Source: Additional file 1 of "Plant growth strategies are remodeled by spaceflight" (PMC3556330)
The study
The authors grow Arabidopsis thaliana on nutrient gel (phytagel) plates aboard the International Space Station, photograph them automatically, and compare root and shoot growth with matched ground controls in identical hardware.

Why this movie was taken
It is the orbital (microgravity) image series of the one continuously imaged plate, in the lower tier; a companion movie shows the ground control. Seeds were planted on the gel surface. LED growth lights are overhead, at the top of the view. Two lines in the Wassilewskija (WS) background (UB::GFP and Adh::GFP) occupy the left two thirds, and one in the Columbia (Col-0) background (DR5::GFP) the right third. These are white-light images, not GFP fluorescence; the greenish cast comes from the camera's GFP filter. Images were taken every 6 h during a 15-day experiment; some are missing. The exact span and playback rate are not stated. Plate grid 13 mm. The movie opens with a title card, "Run 3A Flight".

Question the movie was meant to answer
How do roots and shoots of the two ecotypes grow over time in microgravity under overhead light, in what direction, with what pattern and at what pace?

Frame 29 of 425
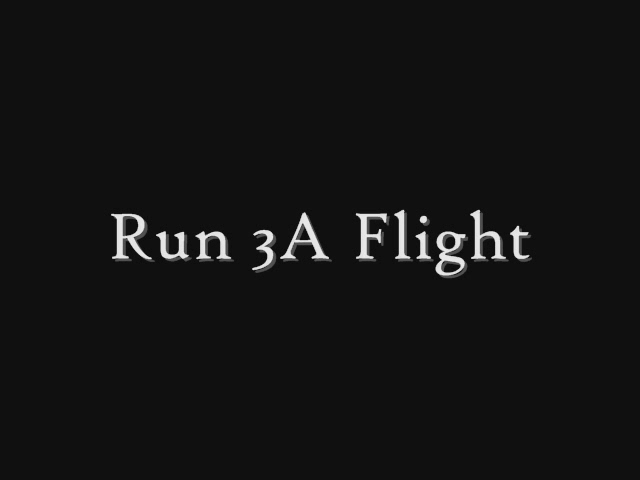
The system is the Arabidopsis seedling, which must set the direction of two growing axes soon after germination. On Earth, starch-filled amyloplasts settle in the columella cells of the root cap and in the shoot endodermis. This redirects PIN-dependent auxin flow, so that unequal cell elongation bends the root down and the shoot up. Light gives a second cue: phototropins steer shoots toward blue light and roots generally away from it, while phytochromes adjust both responses. Root tips also respond to touch and moisture, and on tilted gels on the ground many roots wave and skew sideways, WS typically more strongly than Col-0. Skewing has usually been explained by gravity pressing the tip against the gel.

In orbit the amyloplasts have no consistent direction in which to settle, while the overhead LEDs still provide a light gradient. The plate therefore tests whether light alone can orient roots and shoots, whether waving and skewing need gravity, whether the two ecotypes differ, and how fast organs elongate. Because these are white-light images, they report growth and form, not GFP reporter activity.

No plant is visible yet: the frame is only the "Run 3A Flight" title card, so germination state and starting orientation remain unknown.

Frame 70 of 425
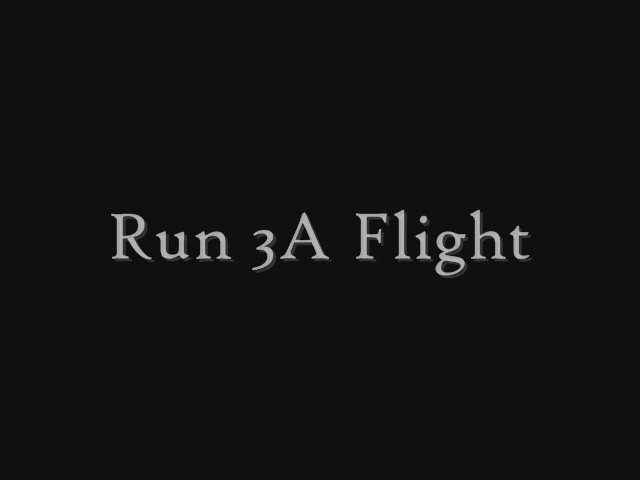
The seedlings have still not come into view: the title card is only fading out, so this interval says nothing about germination, growth rate or direction in either ecotype. No experimental time should be read into these frames either, so growth must be timed from the first plate image and not from the start of the movie.

The first plate images will matter most for their starting state. If the seeds are still intact, each radicle's first direction will partly reflect how the embryo happened to lie on the gel, because the root emerges along the embryo's existing axis. Only later bending, as cells elongate unequally behind the tip, could then be credited to light or another cue. If roots are already out, that early orienting step will have been missed.

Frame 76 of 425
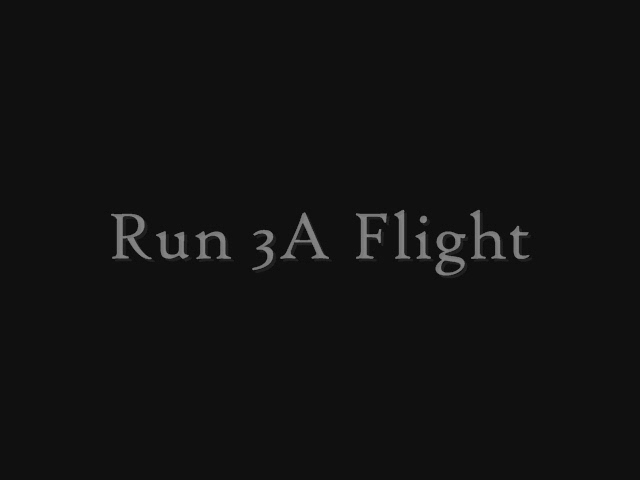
The seedlings are still out of view: only the title card is present, dimming further, so this interval adds no evidence about germination, elongation or orientation in either ecotype, and the zero point for growth is still the first plate image.

Once plants appear, the 6 h spacing will limit which processes can be followed. In ground-grown Arabidopsis, a root or hypocotyl can complete much of a tropic bend within several hours, so a single turn may fall between two images, and faster tip oscillations would be missed. A root, however, keeps a record of its path: cells stop elongating a short distance behind the tip, and the mature part then stays largely where it was laid down on the gel. Waves, skews and changes of heading should therefore remain readable in root shape even where images are missing, whereas shoot movements, which leave less of a trace, may not.

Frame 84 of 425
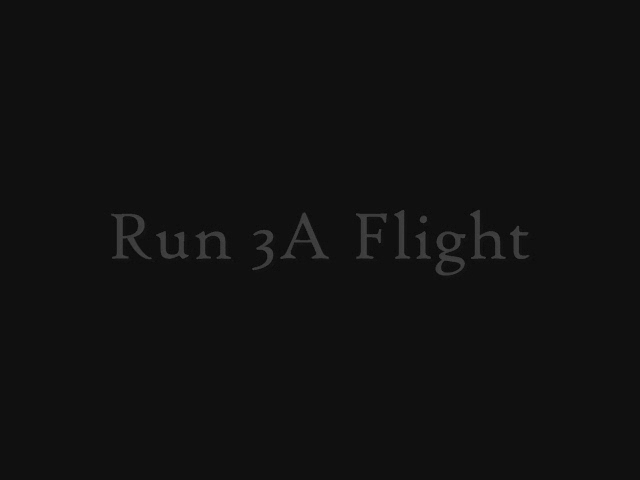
The seedlings are still out of view, with only the title card fading further, so this interval shows nothing about germination, elongation or heading in either ecotype, and the system cannot be said to have changed.

One point will matter for reading the plants when they appear. A root growing away from the overhead LEDs would fit negative phototropism, but it could also simply be keeping the heading its embryo axis gave it. The two can be told apart by seedlings that start out pointing sideways or toward the lamps: light steering should bend their tips away from the light, while an unsteered root should keep its original course or drift. A sideways slant shared by many WS roots but weaker in Col-0 would suggest a genetic growth bias, although the lines also occupy different parts of the plate, so local light or moisture could contribute.

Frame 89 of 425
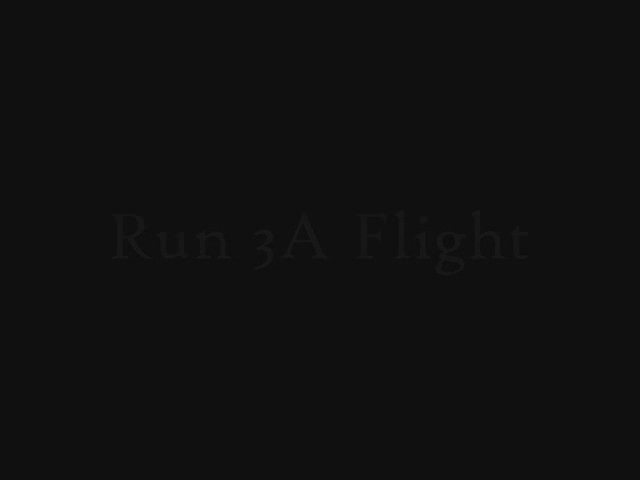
The seedlings remain out of view: the title card has now almost vanished, and no seed, root or shoot shows through it, so this interval adds nothing about germination, growth rate or heading in either ecotype.

Pace will need as careful a reading as direction once the plants appear. A root lengthens because the meristem supplies cells and those cells then expand several-fold in the elongation zone, so a slower root could reflect fewer cells produced, smaller final cell length, or both; whole-plate images cannot separate these. Early growth also draws on oil and protein stored in the embryo, before the cotyledons' photosynthesis takes over. A difference between WS and Col-0 in root length could therefore come simply from later germination, and only the slope of length against time after each root emerges would show a true difference in elongation rate.

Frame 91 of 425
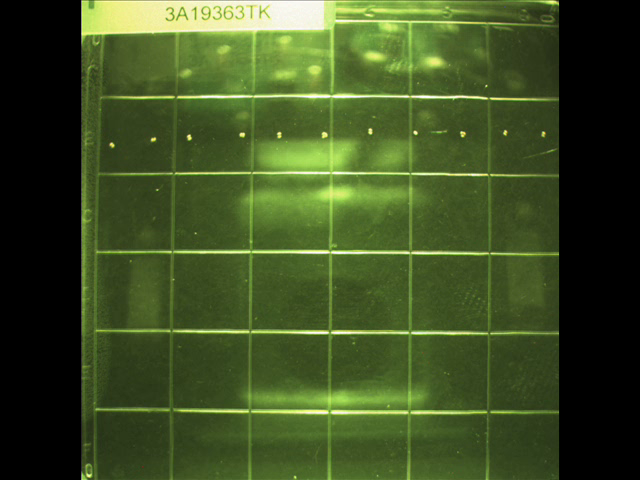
The embryos are still enclosed in their seeds, so this image supplies the starting state the earlier notes were waiting for. Eleven compact planting sites lie in a row across the upper plate, and none shows a clear radicle, hypocotyl or cotyledon. Several sites look double, which could mean paired seeds or two highlights on one seed coat. The streak beside one site near the WS/Col-0 border is detached from the seed, so it is probably a mark on the plate and not a root.

The seeds have probably taken up water from the gel. In Arabidopsis generally, light acting through phytochrome then raises gibberellin relative to abscisic acid, which weakens the endosperm and lets embryo cells expand until the radicle breaks out. None of that is visible at this scale. Because no root is out in either ecotype, growth can be compared from this state, although the moment of emergence will be known only to within the gap to the next photograph.

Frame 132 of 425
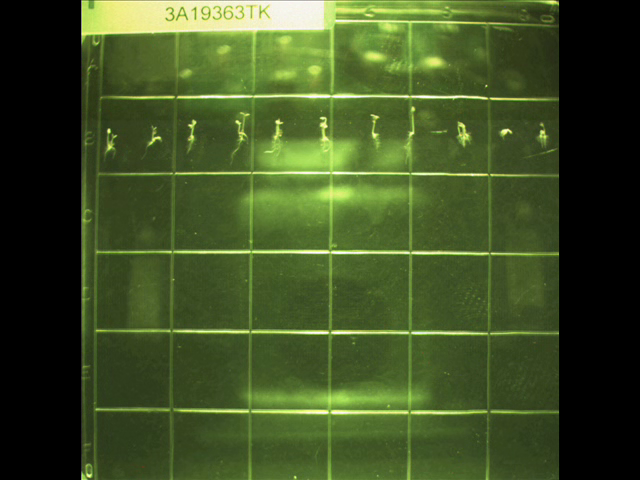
The embryos have germinated and set up opposing axes without a gravity cue: most shoots now extend toward the lamps and most roots away from them. WS hypocotyls reach roughly 2.5–4 mm and Col-0 ones about 2 mm, and several have spread their cotyledons, as expected of light-grown seedlings. Phototropin-driven unequal elongation probably orients the shoots. The next-to-last WS seedling first lies aslant and then stands up toward the lamps while its cotyledons open, which suggests active steering beyond the embryo's starting axis, although unfolding of the bent hypocotyl could contribute.

Root headings are less uniform. Several WS roots slant or curve to the same side, so such a slant does not require gravity pressing the tip against the gel. It is too early to call this a consistent skew, or to compare it with the few, shorter Col-0 roots, which already look bristly, probably with root hairs. One Col-0 site lags clearly, probably from late germination.

Paired shoots at some sites show that double spots were two seeds; the ring at the first site is such a pair, whose curved hypocotyls separate as they lengthen. First emergence falls between the first two photographs, so intact seeds turn into rooted seedlings in one step.

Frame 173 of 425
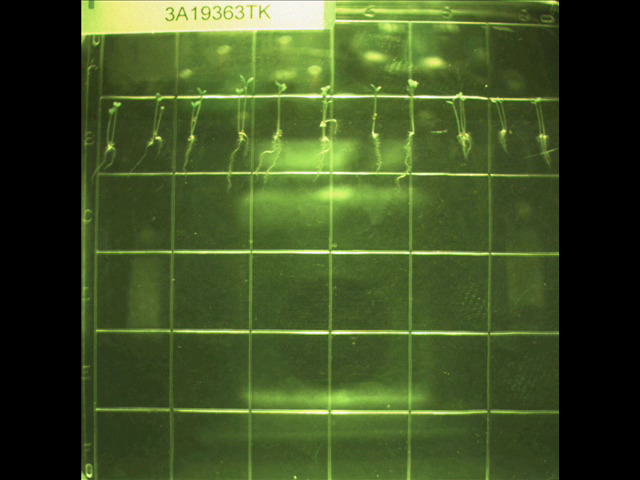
The seedlings are extending both organs away from the seed, with the shoots steering by light. WS hypocotyls have roughly doubled to about 8 mm, Col-0 ones have reached 5–6 mm, and the cotyledons have spread. In Arabidopsis generally, hypocotyls lengthen mainly by cell expansion. Shoots on both flanks lean toward the plate's centre while central ones stand straight, suggesting phototropism toward brighter central light.

Most WS roots continue slanting to one side and reach about 5–9 mm. Col-0 roots are shorter and straighter, with the outermost drifting the opposite way. An outward light gradient could contribute, but the last WS root, beyond the centre, also veers to the WS side, favouring a genetic skew. Its tip turns sideways, then back away from the lamps, so waving does not require gravity.

At the sixth site, a probable misplaced root arches sideways and then away from the light. The late Col-0 site has nearly caught up in shoot height, supporting delayed germination.

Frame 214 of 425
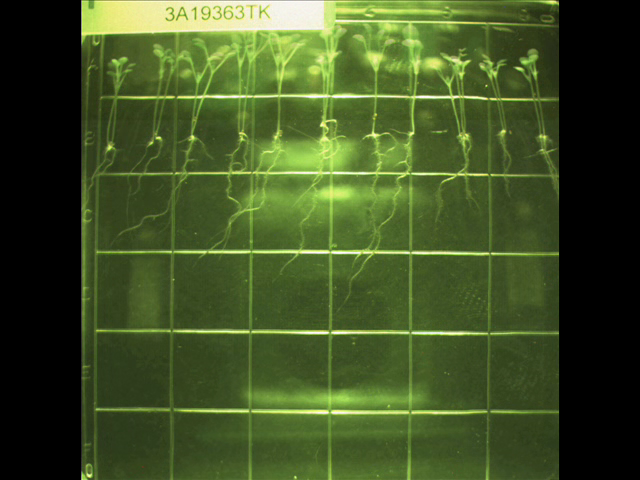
The seedlings are moving from simple axis extension to building shoot and root systems, and the WS slant strengthens. WS primary roots grow strongly away from the lamps, the longest going from about 9 to 30 mm, and central roots that headed roughly 10–20° off the light axis now lay new segments at roughly 25–50°. They still wave: one swings to the opposite side before joining the shared slant. This strengthens the case that neither pattern needs gravity. Nearly all of the advance comes in two successive jumps, in roots and shoots together, which probably span missing images and should not be read as a growth burst.

Several WS plants now send side roots from the root–hypocotyl junction and upper primary root. Some run nearly crosswise and one thin root rises toward the lamps, so branch direction is less tightly aligned with light than the primary axis. In Arabidopsis generally, local auxin maxima start such organs.

Col-0 roots remain shorter, at most about 17 mm. One turns sharply toward the WS slant, then back away from the lamps, while its neighbour drifts oppositely. Col-0 roots are therefore not simply straight; their skew is less uniform.

Shoot apices have probably produced the first true leaves, as crowns widen on lengthening stalks. Flank shoots still lean inward.

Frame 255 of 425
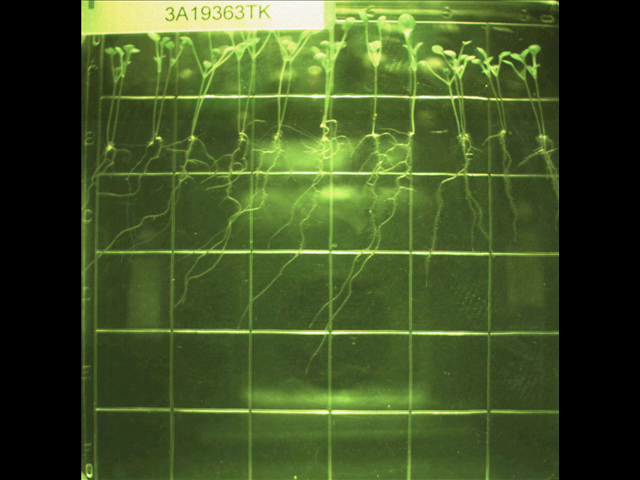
The seedlings are putting most of their visible growth into roots, which advance steadily from one photograph to the next. The fastest WS primary roots add about 11–13 mm, bringing the longest to just over 40 mm. They still head away from the lamps with the shared sideways slant, but their newest segments are straighter than the wavy upper parts. Skew and waving may therefore be partly separable, perhaps because tip–gel contact or light changes with distance.

The leading Col-0 root adds about 9–11 mm and, after its earlier sideways turn, runs nearly straight away from the light. Its pace, close to that of WS, suggests that later emergence or a slow start explains part of the Col-0 length deficit, although other Col-0 roots add only about 7–8 mm.

WS side roots multiply and cross neighbouring root systems, and new side roots now appear on Col-0 plants too. Many run crosswise, so branches remain weakly aligned with light. Shoots gain little hypocotyl length, while leaves enlarge and spread, probably increasing the photosynthate available to roots.

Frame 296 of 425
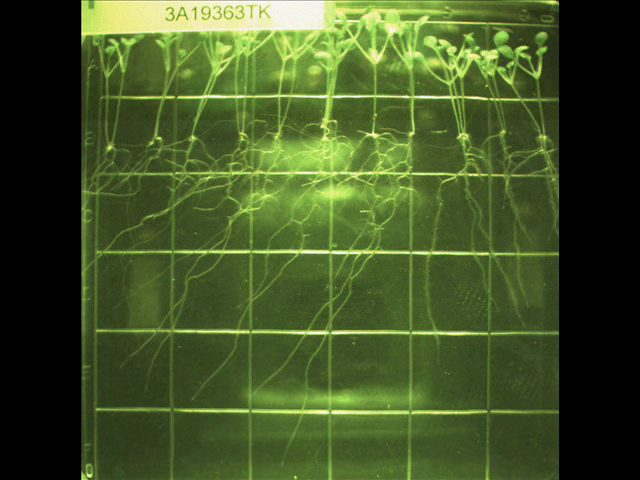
The root systems are still exploring away from the lamps, and branching is spreading down the primary roots. The fastest WS primaries add about 14–16 mm, bringing the longest to nearly 60 mm. Their new segments keep the sideways slant with little waving, so skewing persists even where waving has faded.

The leading Col-0 root adds about 13 mm but now curves gently opposite to the WS slant, and other Col-0 roots add about 11–13 mm and drift that way too. The ecotypes therefore differ more clearly in heading than in current pace. Most of the Col-0 length deficit was already present when this interval began, which keeps late emergence or a slow start as a likely main cause. An outward light gradient could explain the Col-0 drift, but not the WS roots near and beyond the centre that slant the other way.

Short new laterals appear lower on central WS primaries, as expected when primed pericycle founder cells develop behind the advancing tip, while upper laterals lengthen crosswise. Leaves enlarge, but hypocotyls barely lengthen. Paired flank shoots splay apart, perhaps pushed by crowding leaves.

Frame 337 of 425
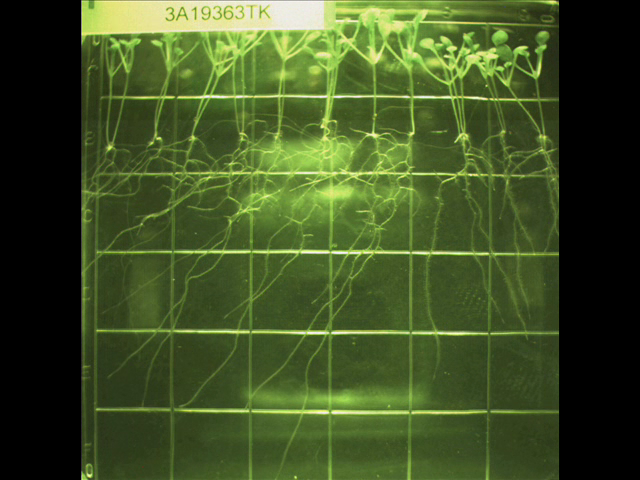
The roots of both ecotypes are still lengthening at their earlier pace, with no late WS slowdown. Only one new plate photograph arrives early in this interval and is then held, so the small advance covers one imaging step. In that step the WS primary tips add about 2–3 mm and the Col-0 tips about 2–2.5 mm, against roughly 2.5–3.7 mm and 2–3 mm per photograph in the steps before. Meristems and elongation zones of leading roots are therefore probably still active. Three WS tips now end beside a grid line that may hide a little growth, and the longest root reaches the edge of view.

Thinner WS roots, probably laterals, lengthen by about 3 mm, as fast as the primaries and along the same slant, so not all side roots stay crosswise. One WS primary turns more sharply sideways just before the grid line, which could be a renewed wave or contact with an uneven surface.

The leading Col-0 root bends back toward the WS side, so its earlier opposite curve was not a fixed skew; other Col-0 tips still drift outward. Leaves and hypocotyls change little, as expected over so short a step.

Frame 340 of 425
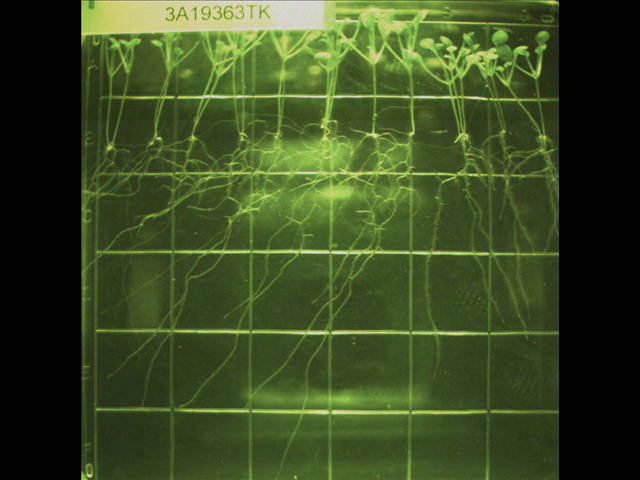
The seedlings show no measurable growth over this interval: the WS and Col-0 primary tips, the crosswise laterals and the leaves all keep their positions and shapes. This is not evidence that growth has stopped. Fast and slow roots in both ecotypes, as well as the shoots, all stand still together because the same plate photograph is being held. When this photograph arrived, roots were still advancing by about 2–3 mm per imaging step.

The still view shows fuzzy margins along the mature parts of several Col-0 roots, probably root hairs. In Arabidopsis, these are tip-growing outgrowths of epidermal cells that have finished elongating, and they increase contact with the gel. If so, epidermal differentiation behind the root tip proceeds without gravity.

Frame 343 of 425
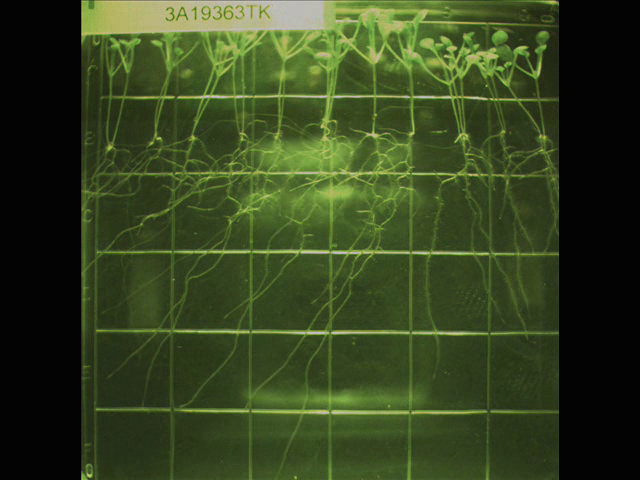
The seedlings again show no growth: WS and Col-0 primary tips, laterals, root hairs and leaves all hold the positions they had in the last note. The whole view dims evenly, plate label included, so this is the movie fading out on a held photograph and not a loss of chlorophyll or plant health.

The path laid down by the mature roots is the firmest evidence here, because a root keeps the record of its course: without gravity, WS primaries grew away from the lamps with a shared slant, their tips lying roughly 20–30° to one side of their seeds, while Col-0 headings varied more. How long the roots could have kept their pace is not shown, since no later plate image is available in these frames.

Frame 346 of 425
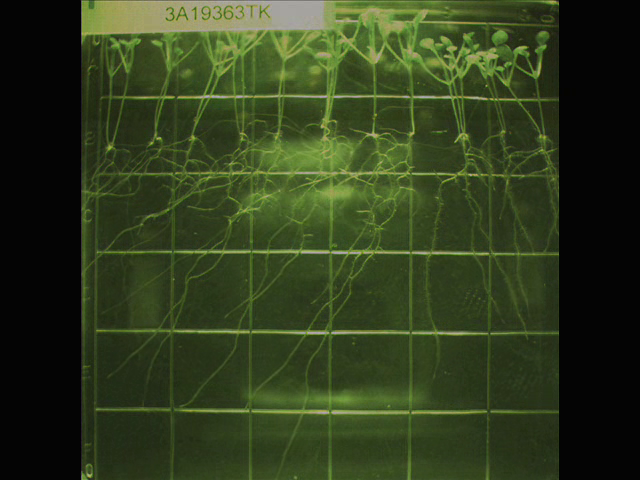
The seedlings show no growth over this interval: primary tips, laterals and leaves in both ecotypes keep their positions while the whole view dims evenly. This supports the reading that the movie is fading out on its last plate photograph, and the dimming says nothing about plant health.

The held image does sharpen one point about branch direction. Around the central WS plants, a few thin roots arch above the root–hypocotyl junction, toward the lamps, before running sideways, while the same plants' primaries head away from the light. Side roots near the junction are therefore not merely crosswise; some briefly grow the "wrong" way. In the matched ground-control movie no root clearly rises above the junction and most side roots run obliquely downward, so gravity probably prevents such excursions there. Light avoidance is probably weaker in these organs, or is overridden by the direction in which they emerge and by contact with the gel or neighbouring roots. On the ground, young laterals keep the angle they acquire after emergence until a later gravity-driven downward bend (PMC5979548).

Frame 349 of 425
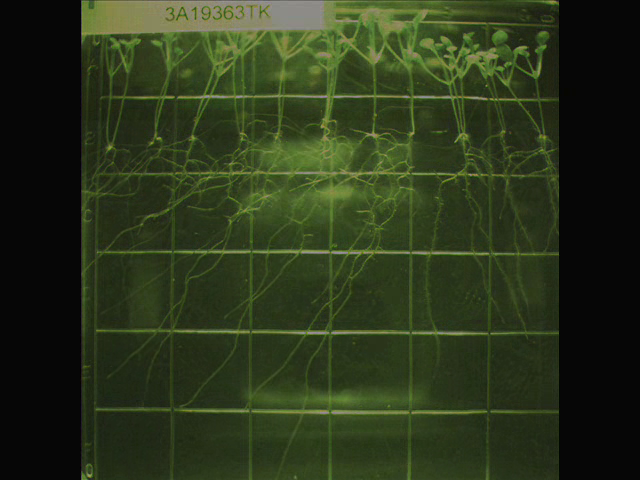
The seedlings show no growth over this interval: primary tips, laterals, hypocotyls and leaves in both ecotypes hold their positions while the whole view, label included, dims further. This fits the fade-out on a held plate photograph.

The held image does show how branching is ordered along the root. In the central WS plants, long laterals crowd the upper primary root and short ones sit lower down, while roughly the last two grid squares (about 25 mm) behind the tips look unbranched. In Arabidopsis generally, pericycle founder cells are primed near the tip but emerge as laterals only later, in older tissue, and auxin controls both steps. The old-to-young gradient seen here suggests that this sequence continues without gravity, although very small laterals could be missed at this scale.

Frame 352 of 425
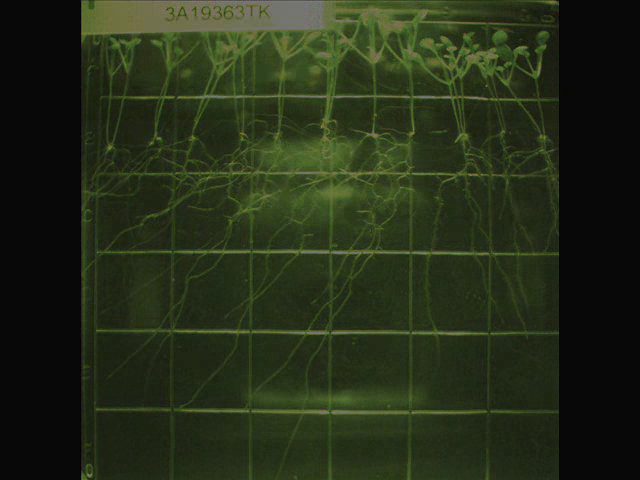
The seedlings show no growth over this interval: root tips, laterals, hypocotyls and leaves in both ecotypes keep their positions as the held plate photograph fades further, and the faintest tips are being lost to dimming, not withdrawing.

The held image does help explain the varied Col-0 headings. At the innermost Col-0 site, two or three hypocotyls rise almost together, yet below them one long root turns toward the WS side while others run away from the lamps and slightly outward. These probable siblings share genotype and nearly the same light and gel, so a broad light or moisture gradient alone is unlikely to explain the split. Small differences in embryo orientation, tip contact with the gel or contact between roots probably set each course, with light avoidance keeping the overall heading. Tracing each root to its own shoot through the tangle is uncertain, however.

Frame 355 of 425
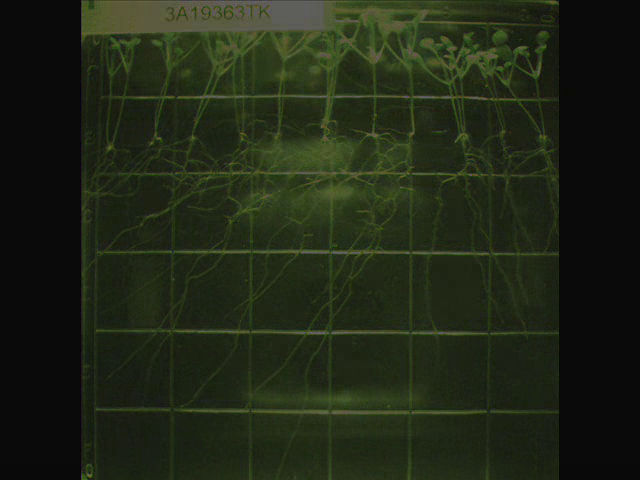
The seedlings show no growth over this interval. Primary tips, laterals, hypocotyls and leaves in both ecotypes stay in place as the held plate photograph dims further, so the loss of faint roots is not biological.

The held image does show where shoot elongation ended up. From the root junction to the base of the leaf stalks, WS hypocotyls measure about 11–13 mm and Col-0 ones about 9–10 mm, so the early WS lead persisted after the late Col-0 site had caught up with its neighbours. That favours a lasting ecotype difference over delayed germination alone, although local light could contribute. Both are long for Arabidopsis in bright white light, where phytochromes and cryptochromes normally restrain hypocotyl cell expansion. The matched ground-control movie shows the same order and even longer hypocotyls, about 14–15 mm in WS and 12 mm in Col-0, so microgravity is not needed for this stretching. Weak light reaching the shoots or the sealed plate's air is a more likely cause.

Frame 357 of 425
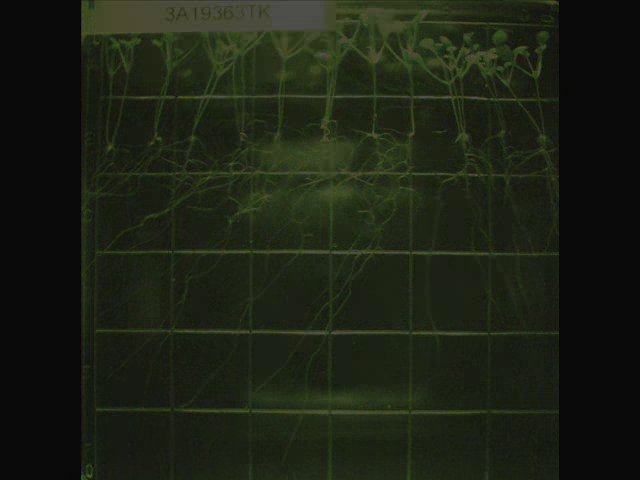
The seedlings show no growth over this interval: shoots, laterals and the still-visible primary roots in both ecotypes hold their positions as the held plate photograph dims. The Col-0 roots that seem to shorten are only losing contrast.

The held image does show how steady the WS slant is. Several lower WS primaries run fairly straight at roughly 35–50° from the direction directly away from the lamps, while another primary and the longest root's last stretch are nearer 20°. If light avoidance alone set the course, these tips should have kept turning until they pointed straight away from the light. A held oblique angle suggests that a sideways bias balances a weak light response, or that light deep in the plate is too dim or scattered to correct the heading. In ground-grown Arabidopsis, skewing often accompanies twisting of epidermal cell files, which cannot be resolved here.

